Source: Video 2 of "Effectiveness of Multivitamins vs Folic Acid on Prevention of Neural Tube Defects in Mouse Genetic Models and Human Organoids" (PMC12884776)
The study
The authors compare folic acid alone with folic acid-containing multivitamins/minerals in mouse mutants prone to neural tube defects and in human iPSC-derived neural tube-like organoids, which are elongated neuroectoderm structures grown in Matrigel with a single lumen.

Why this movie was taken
It is part of the basic description of the organoids. The human WTC iPSC line carries mono-allelic mEGFP-tagged histone H2B (green), which marks chromatin, so nuclei and chromosomes are visible. No mutation or supplement is mentioned for this movie. Organoids were imaged live between days 5 and 6 of induction on a spinning disc confocal; whether each frame is a single plane or a projection is not stated. Single panel, one frame every 3 min, printed clock (h:min:s) from 0 to 63 min. Scale bar 15 µm. The printed label "IKNM" means interkinetic nuclear migration, movement of nuclei along the apical-basal axis during the cell cycle. The apical surface faces the lumen; neither is labelled in the frames.

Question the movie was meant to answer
How do nuclei move within the organoid wall, and where along its apical-basal axis do cells divide?

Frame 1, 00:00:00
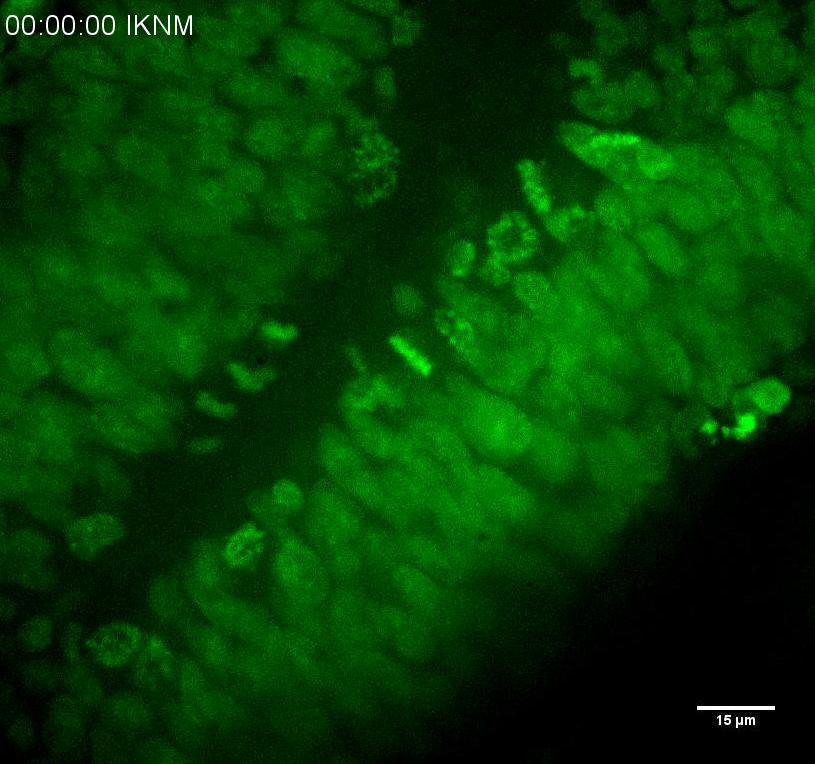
The organoid wall is a pseudostratified neuroepithelium: tightly packed progenitors with their nuclei at many depths, and here two facing walls meet across a dark strip. The apical surfaces face each other inside that strip, which probably holds a narrow slit of lumen plus nucleus-poor apical cytoplasm; in another organoid from this study, stained for actin, the two apical surfaces lie only about 5 µm apart within a dim strip some 20 µm wide. The basal surface of one wall meets the dark Matrigel. In other neuroepithelia, nuclei replicate DNA away from the lumen, move apically in G2, divide there, and the daughters' nuclei return basally. Actomyosin, microtubule motors and crowding by neighbours drive these movements to different degrees in different tissues (PMC7538155). H2B-mEGFP reports chromatin only, so the movie can test where nuclei go and divide, but not which force moves them.

The tissue is already proliferating. Interphase nuclei, many elongated along the apical-basal axis, fill the walls, while nearly all recognisable mitotic chromatin lies beside the lumen. One cell holds a compact metaphase plate roughly perpendicular to the apical surface, which implies a spindle parallel to it. Nearby, a chromosome ring suggests prometaphase seen end-on, and speckled nuclei are probably condensing in prophase. Across the lumen, short chromatin bars lined up along the surface are probably separating sister sets. Bright clumps at the basal edge look more like dying-cell fragments than mitosis. One frame shows apical mitosis, but not yet nuclear migration.

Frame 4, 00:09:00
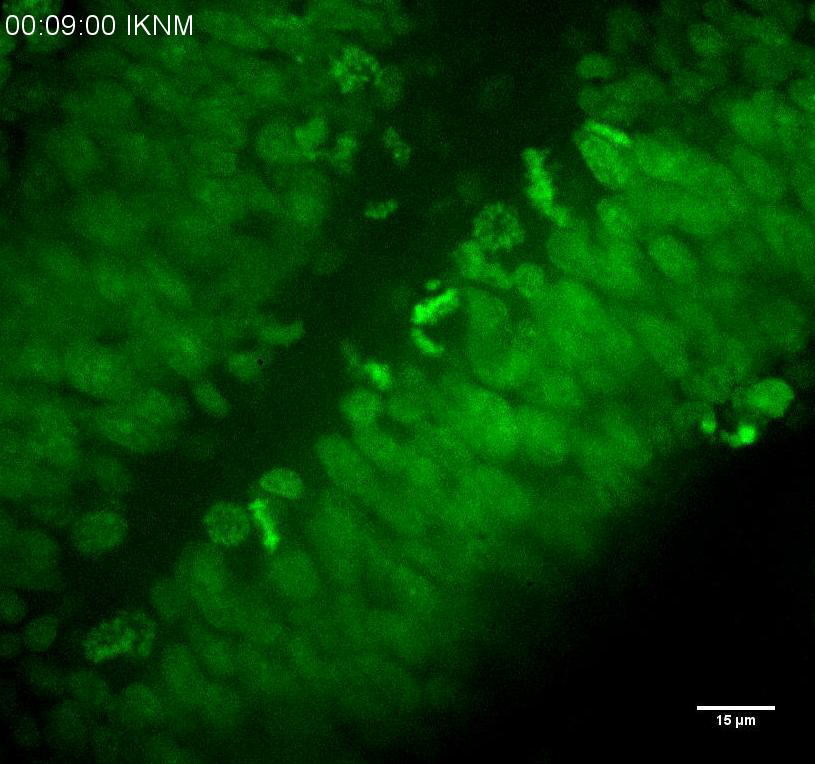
The progenitors are passing through mitosis at the lumen much faster than interphase nuclei move through the wall. The cell that held the metaphase plate has entered anaphase: its chromatin split into two parallel bars within 3 min, and the sister sets now lie roughly 11 µm apart, along the apical surface. This bears out the predicted spindle direction and leaves both sets at the lumen; whether both daughters inherit apical contact needs a membrane marker.

Its neighbour, probably in prophase earlier, has condensed its chromosomes into an almost plate-like mass and shifted several micrometres toward the lumen, probably by mitotic rounding or late apical migration. Farther along this wall another plate has formed, while the end-on ring persists, perhaps still aligning its chromosomes. Across the lumen the short bars have become dimmer and rounder, fitting telophase decondensation. The basal clumps barely change, favouring debris over mitosis. Basal return is not yet evident.

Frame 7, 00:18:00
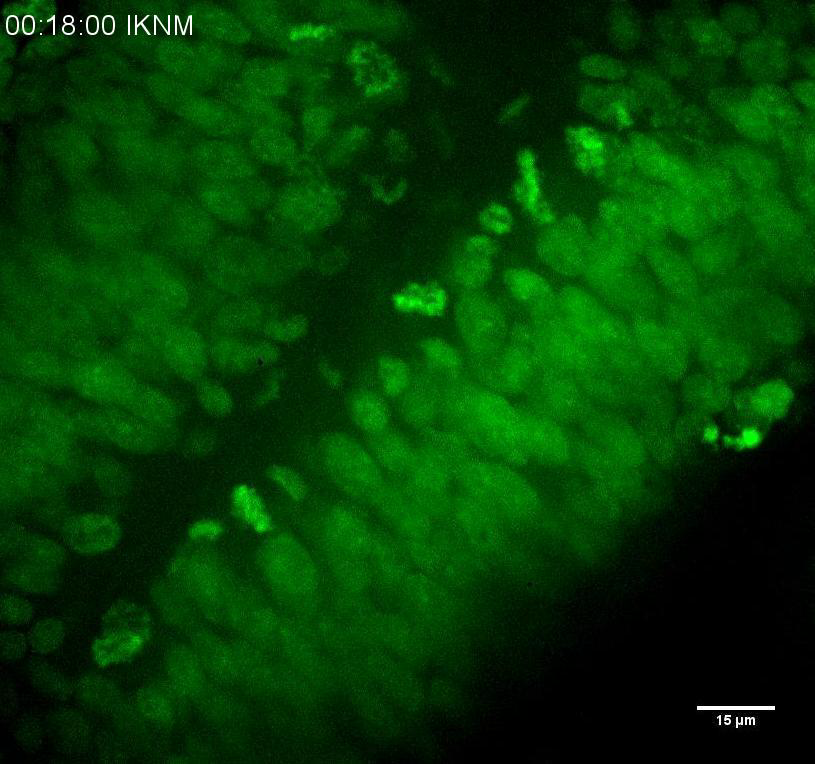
The progenitors that divided earlier are now leaving mitosis, and the first hint of basal return appears. The two sister chromatin sets that had separated along the lumen have dimmed and rounded within 9 min, as expected when telophase chromatin decondenses, and both now sit roughly 3 µm farther into the wall. That shift is small, so later frames must show whether it continues; crowding by neighbours could push the nuclei, but chromatin alone cannot show this.

Other cells are moving the opposite way. Farther along this wall, a nucleus condenses into a compact chromosome mass while shifting about 4 µm toward the lumen, consistent with late apical migration or mitotic rounding.

The sisters' condensed neighbour has not divided: its chromosomes opened into a ring, then formed an oblique bar, suggesting the spindle is still turning or tilting. The end-on ring gave way to a smaller one, perhaps a sister set after anaphase.

Most recognisable mitoses remain beside the lumen, but one compact, plate-like bar has appeared about 20 µm into the facing wall. Either this progenitor is dividing away from the lumen, or an apical surface curves past it out of plane.

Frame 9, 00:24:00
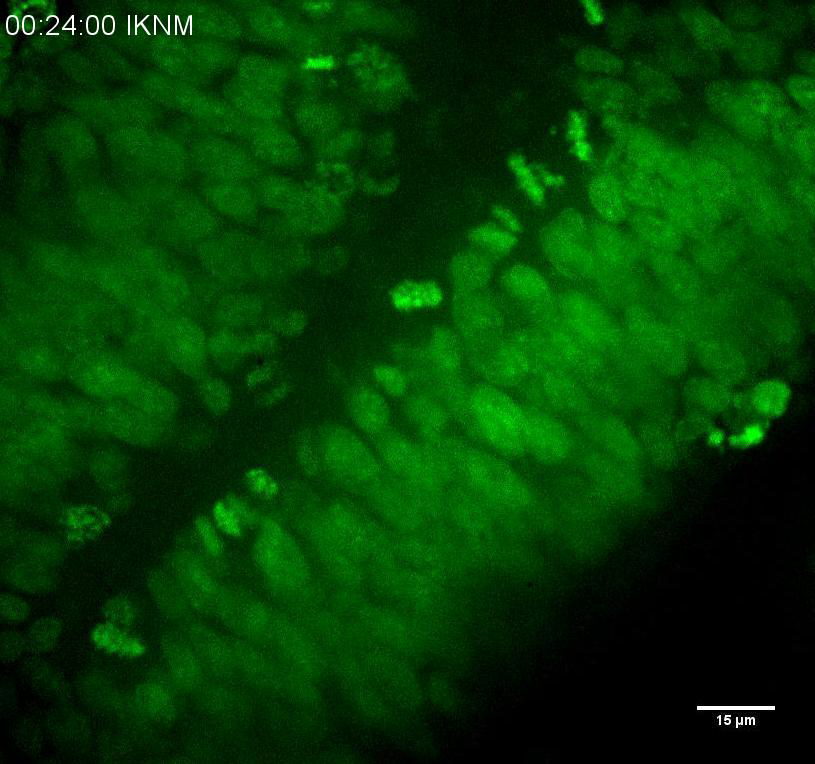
The progenitors keep turning over at the apical surface, with condensation, alignment and segregation side by side, while basal return stalls. In the wall whose outer edge is visible, a compact chromosome mass opened into a rounded figure, then separated within 3 min into two sets about 9 µm apart along the lumen, another division parallel to the surface. Farther along, an irregular prometaphase mass tightened into a plate and shifted about 3 µm apically as its chromosomes congressed.

The sisters' condensed neighbour remains an undivided bar, so it is probably still waiting for complete spindle attachment. The sisters themselves have hardly moved, so their earlier 3 µm shift is not yet sustained migration.

Across the lumen, a nucleus lost its smooth outline and became clumped, probably entering prometaphase. A plate lying parallel to the apical surface there gave two short bars about 6 µm apart, one nearer the lumen than the other, which suggests a nearly radial spindle. The plate deep in the facing wall opened into a rosette at 21 min and then probably entered anaphase, with sets about 11 µm apart, so that cell divided where it stood, some 15 µm from the visible lumen.

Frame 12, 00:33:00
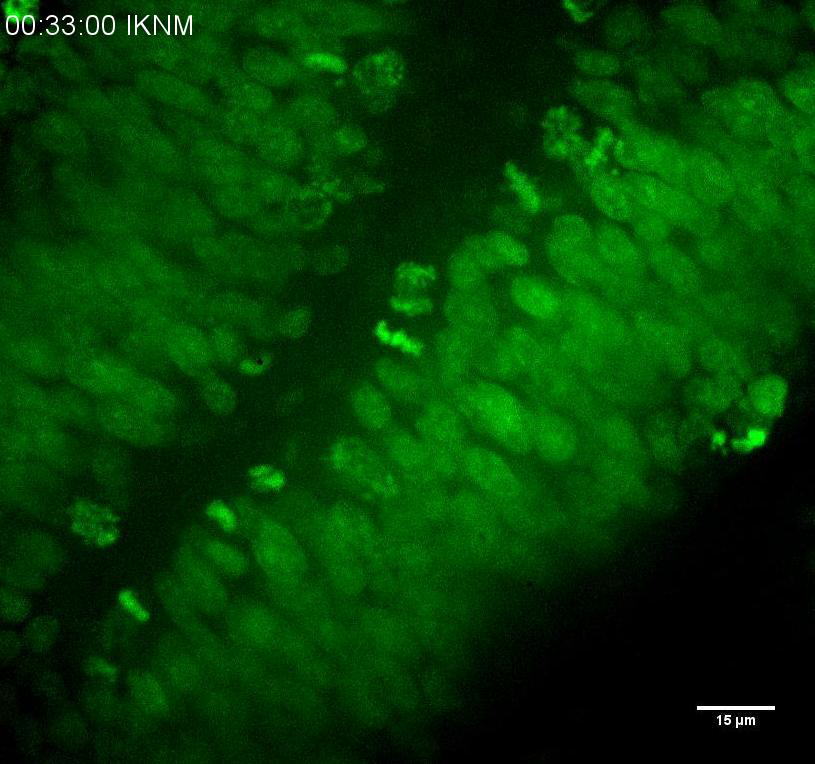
The delayed cell, the sisters' condensed neighbour, has now divided. Its thick bar tightened into a thinner plate, then split within one 3 min step into sets about 6 µm apart, as expected once all chromosomes attach and the spindle checkpoint releases anaphase. Its axis is oblique to the apical surface. Across the lumen, the stacked bars drew apart from about 6 to 10 µm, within roughly 20° of the apical-basal axis, so one division was probably nearly radial. Farther along the first wall, another cell's sister sets separated along the lumen from about 6 to 13 µm.

Basal return is becoming clearer: one dim, flattened nucleus, probably a recent daughter, swelled and moved about 4 µm deeper in 9 min. A brighter division pair beside it remains at the lumen, so return seems to follow exit from mitosis.

Traffic also runs apically. A speckled, probably prophase nucleus condensed into a prometaphase mass while shifting about 4 µm lumenward. Beside it, a bar opened into a rosette, probably because its spindle turned toward the viewer. Another nucleus is becoming clumped several micrometres deep, suggesting condensation can begin before nuclei reach the surface.

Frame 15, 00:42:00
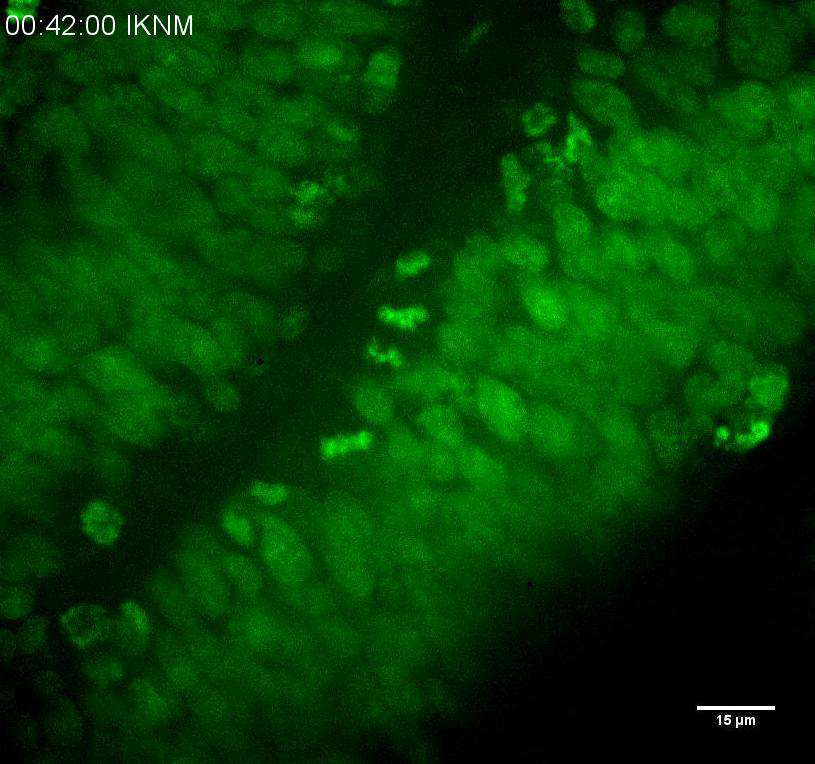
Basal return is now sustained in one nucleus. The dim, flattened daughter that had begun to leave the lumen kept going, so it has moved about 9 µm basally since 18 min, at roughly 0.4 µm/min, through a wall nearly 60 µm thick. Nuclei deep in the same wall did not drift basally with it. The bright division pair beside it has dimmed and shifted about 2–4 µm basally, supporting return after mitotic exit; in zebrafish retina most daughter nuclei also leave the apical surface within minutes (PMC7538155).

Another progenitor links apical migration to mitosis. The nucleus that was clumping several micrometres deep became a loose prometaphase mass within 3 min, then a plate by 42 min, while its chromatin moved about 5 µm toward the lumen. This strengthens the idea that condensation starts before arrival, though late migration and mitotic rounding remain inseparable without a membrane marker. The plate lies oblique to the apical surface, so its spindle probably does too.

The delayed cell's sister sets separated rapidly to about 12 µm, then nearly stopped, as expected when anaphase elongation ends; they remain compact beside the lumen. Its neighbouring plate has probably just split, with one set now overlapping a daughter set of the delayed cell.

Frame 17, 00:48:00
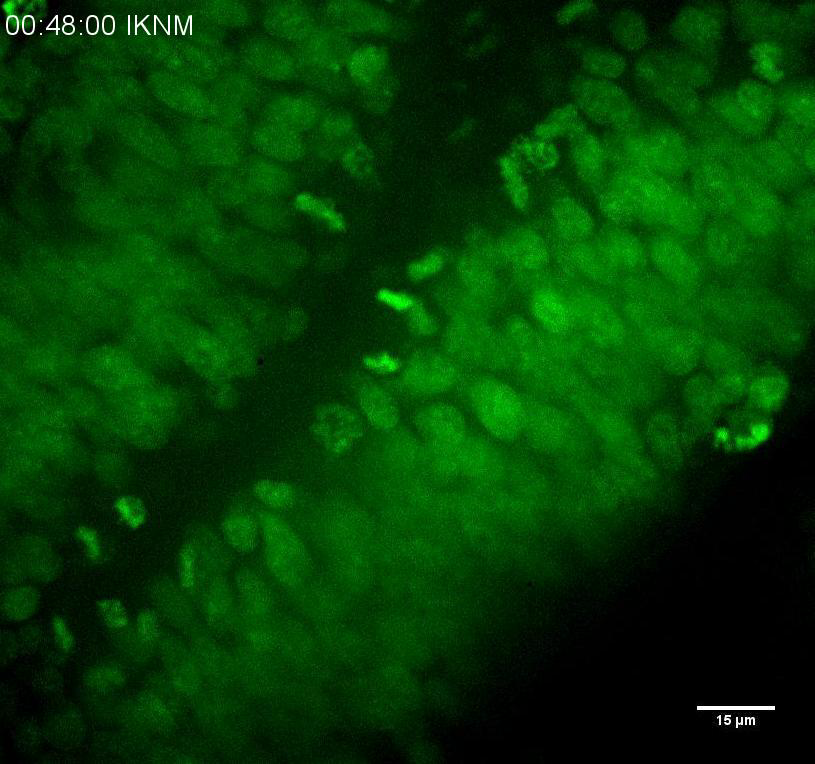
Divisions finish within minutes at the lumen, and spindles prove mobile until then. Near one end of the visible lumen, two cells on facing walls, each showing a chromosome ring or rosette at 42 min, entered anaphase by 45 min; their sister sets are now about 10 µm apart, roughly along the apical surface. This fast change from ring to in-plane separation suggests late spindle rotation or rapid alignment. The oblique plate from the last note went the other way, opening into a rosette, so it has probably turned face-on, and its chromatin moved another 3 µm toward the lumen. Apical movement therefore continued after the chromosomes had aligned. Across the lumen, a loose prometaphase mass became a plate perpendicular to the surface.

The probable anaphase beside the delayed cell is confirmed: its sets separated from about 8 to 12 µm. The delayed cell's daughters have dimmed and shifted 1–3 µm basally, consistent with early return.

One nucleus condensed about 40 µm from the visible lumen, so it is either a non-apical mitosis or near an apical surface outside this plane.

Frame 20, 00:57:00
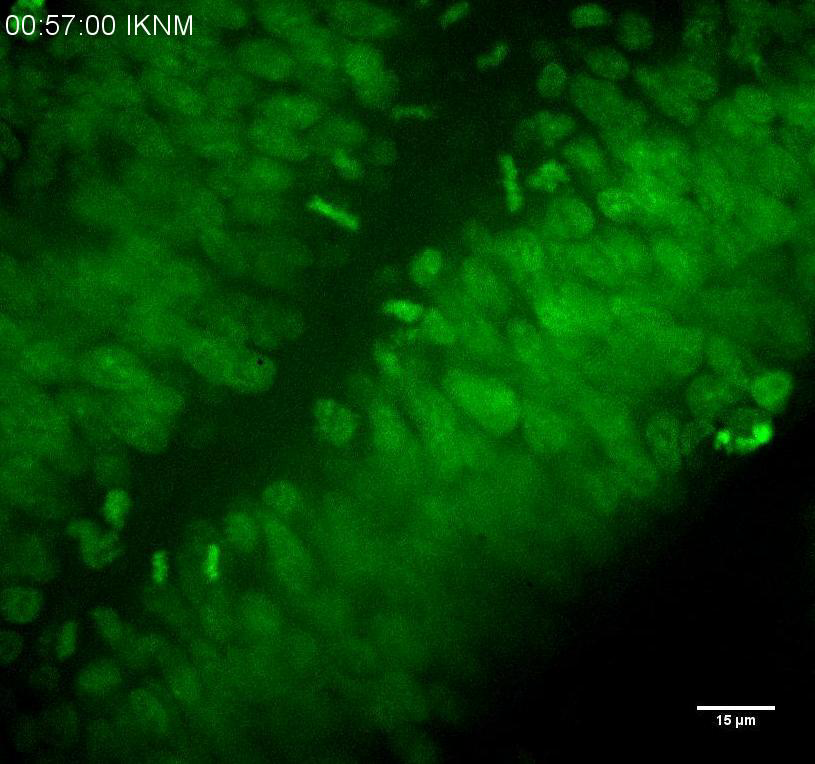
The progenitors are pairing quick segregation with slower return to interphase. Near one end of the visible lumen, a metaphase plate widened by 54 min and split into two bars about 10 µm apart by 57 min, along an axis oblique to the apical surface. The pairs that divided there earlier have dimmed and broadened, as expected in telophase, and so has the pair beside the delayed cell. The daughter set lying behind that pair has moved only about 2 µm farther basally, while another has rounded with little movement, so decondensation does not require immediate return.

Other cells wait before anaphase. One plate across the lumen has only thinned, and the rosette is undivided after 9 min, probably still held by the spindle checkpoint. The longest wait belongs to a third plate: it has stayed condensed and undivided within about 4 µm of the same apical site since the first frame, 57 min ago, and now broadened briefly and narrowed again, probably by rocking. One stalled mitosis explains this better than successive cells, because no sister sets ever separate from it. Light stress is a possible cause.

An interphase nucleus in the facing wall pushed its leading end 3–4 µm lumenward, consistent with apical migration before mitosis. Mitotic bars also appear inside the dark strip, as expected if it contains apical cytoplasm.

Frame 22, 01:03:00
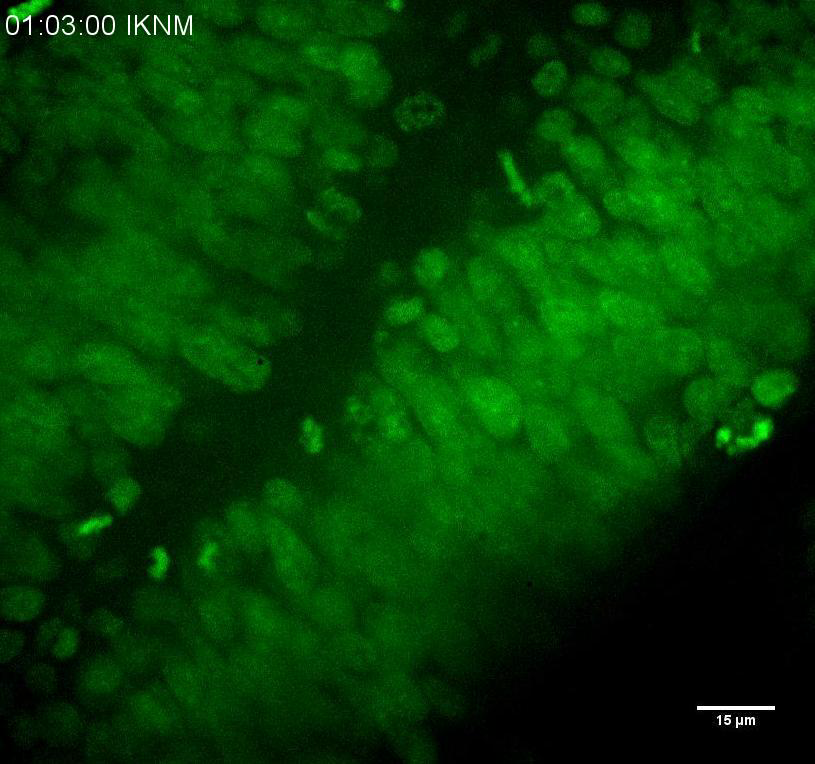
Two waiting progenitors have probably now divided. The rosette stayed whole at 60 min, but by 63 min two chromatin clumps about 10 µm apart flank its former position, roughly along the lumen, as expected once the checkpoint releases anaphase; the looser clump makes this tentative. Across the lumen, the plate that had only thinned became two parallel arcs about 5 µm apart along the apical surface, in line with its predicted spindle, so it is probably in early anaphase. A neighbour of the rosette turned speckled, probably beginning prophase.

Another bar-shaped plate across the lumen opened into a ring within 3 min, either a spindle turning or the same early split seen obliquely. The long-stalled plate broadened again, then narrowed at a new angle, still undivided after 63 min. Toward the lumen's end, an irregular prometaphase mass tightened into a plate, while the newest sister sets curved and stopped separating, fitting late anaphase or telophase.

Nuclear migration lags: daughters beside the delayed cell rounded with little displacement, and the elongated nucleus made no further lumenward progress. The movie therefore shows mostly apical division, with partial nuclear returns of up to about 9 µm, but no complete basal return.

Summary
The organoid wall is a pseudostratified neuroepithelium, nearly 60 µm thick, in which progenitors divide mainly at the lumen while interphase nuclei fill the rest of the wall. In other neuroepithelia, nuclei move apically in G2 and daughter nuclei return basally, giving many cells turns at a limited apical surface. H2B-mEGFP shows chromatin position and mitotic stage, but not the forces involved.

Mitosis was asynchronous and anaphase fast. A metaphase plate present at 0 min had become two separated sister sets by 6–9 min, and these rounded and dimmed by 18 min. Their neighbour, condensed by 3 min, divided only at 33 min, then reached about 12 µm separation by 42 min. Another nucleus condensed below the surface from 33 min, moved about 5 µm lumenward as it formed a plate by 42 min and 3 µm more by 48 min, and probably divided at 63 min. Further divisions followed at 45, 57 and probably 63 min. Many daughter nuclei shifted only a few micrometres basally, but one moved about 9 µm between 18 and 42 min.

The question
The movie answers the question partly. The division site is fairly clear: most recognisable mitoses lie beside the lumen throughout, although one plate about 20 µm into the facing wall (15–24 min) and one nucleus about 40 µm away (48 min) condense deeper. Nuclear movement is visible in pieces. Lumenward shifts of 4–8 µm accompany condensation and alignment (9–18 and 33–48 min); in zebrafish retina, directed apical movement likewise starts about 30 min before metaphase (PMC2791877). Basal shifts of 2–9 µm follow divisions (18–42 and 42–57 min). Deep nuclei in the same wall did not drift basally, so drift does not explain the return, but mitotic rounding, crowding and focal change could contribute. No nucleus was followed through a complete apical-basal round trip; 63 min is probably too short. Full proof needs longer three-dimensional tracking with apical and membrane markers.

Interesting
Chromosome plates tilt or switch between bar and ring views (9–33 and 42–48 min). Most divisions run along the surface, some are oblique, and one across the lumen is nearly radial (24–30 min). Spindles may turn until late, with consequences for apical inheritance. Confidence is moderate; label centrosomes, membranes and ZO-1 in 3D and follow daughter fates.

Mitotic timing varies widely. Two cells stayed condensed for about 30 min before anaphase, the first with a small chromatin piece apart from its plate at 9 min, which fits late congression. Farther along the same wall, one plate keeps its apical site in every frame for 63 min without separating, so it is most likely a single stalled mitosis, from slow attachment or light stress. Confidence is high for the delay, low for its cause; vary light dose and inhibit the checkpoint.

Compact chromatin persists at the basal edge throughout, while the deep mitoses at 15–24 and 48 min lie far from the visible lumen. The first probably reflects death with slow clearance; the others could be non-apical divisions or a curved lumen. Test with cleaved caspase-3, phospho-histone H3 and apical markers in z-stacks.

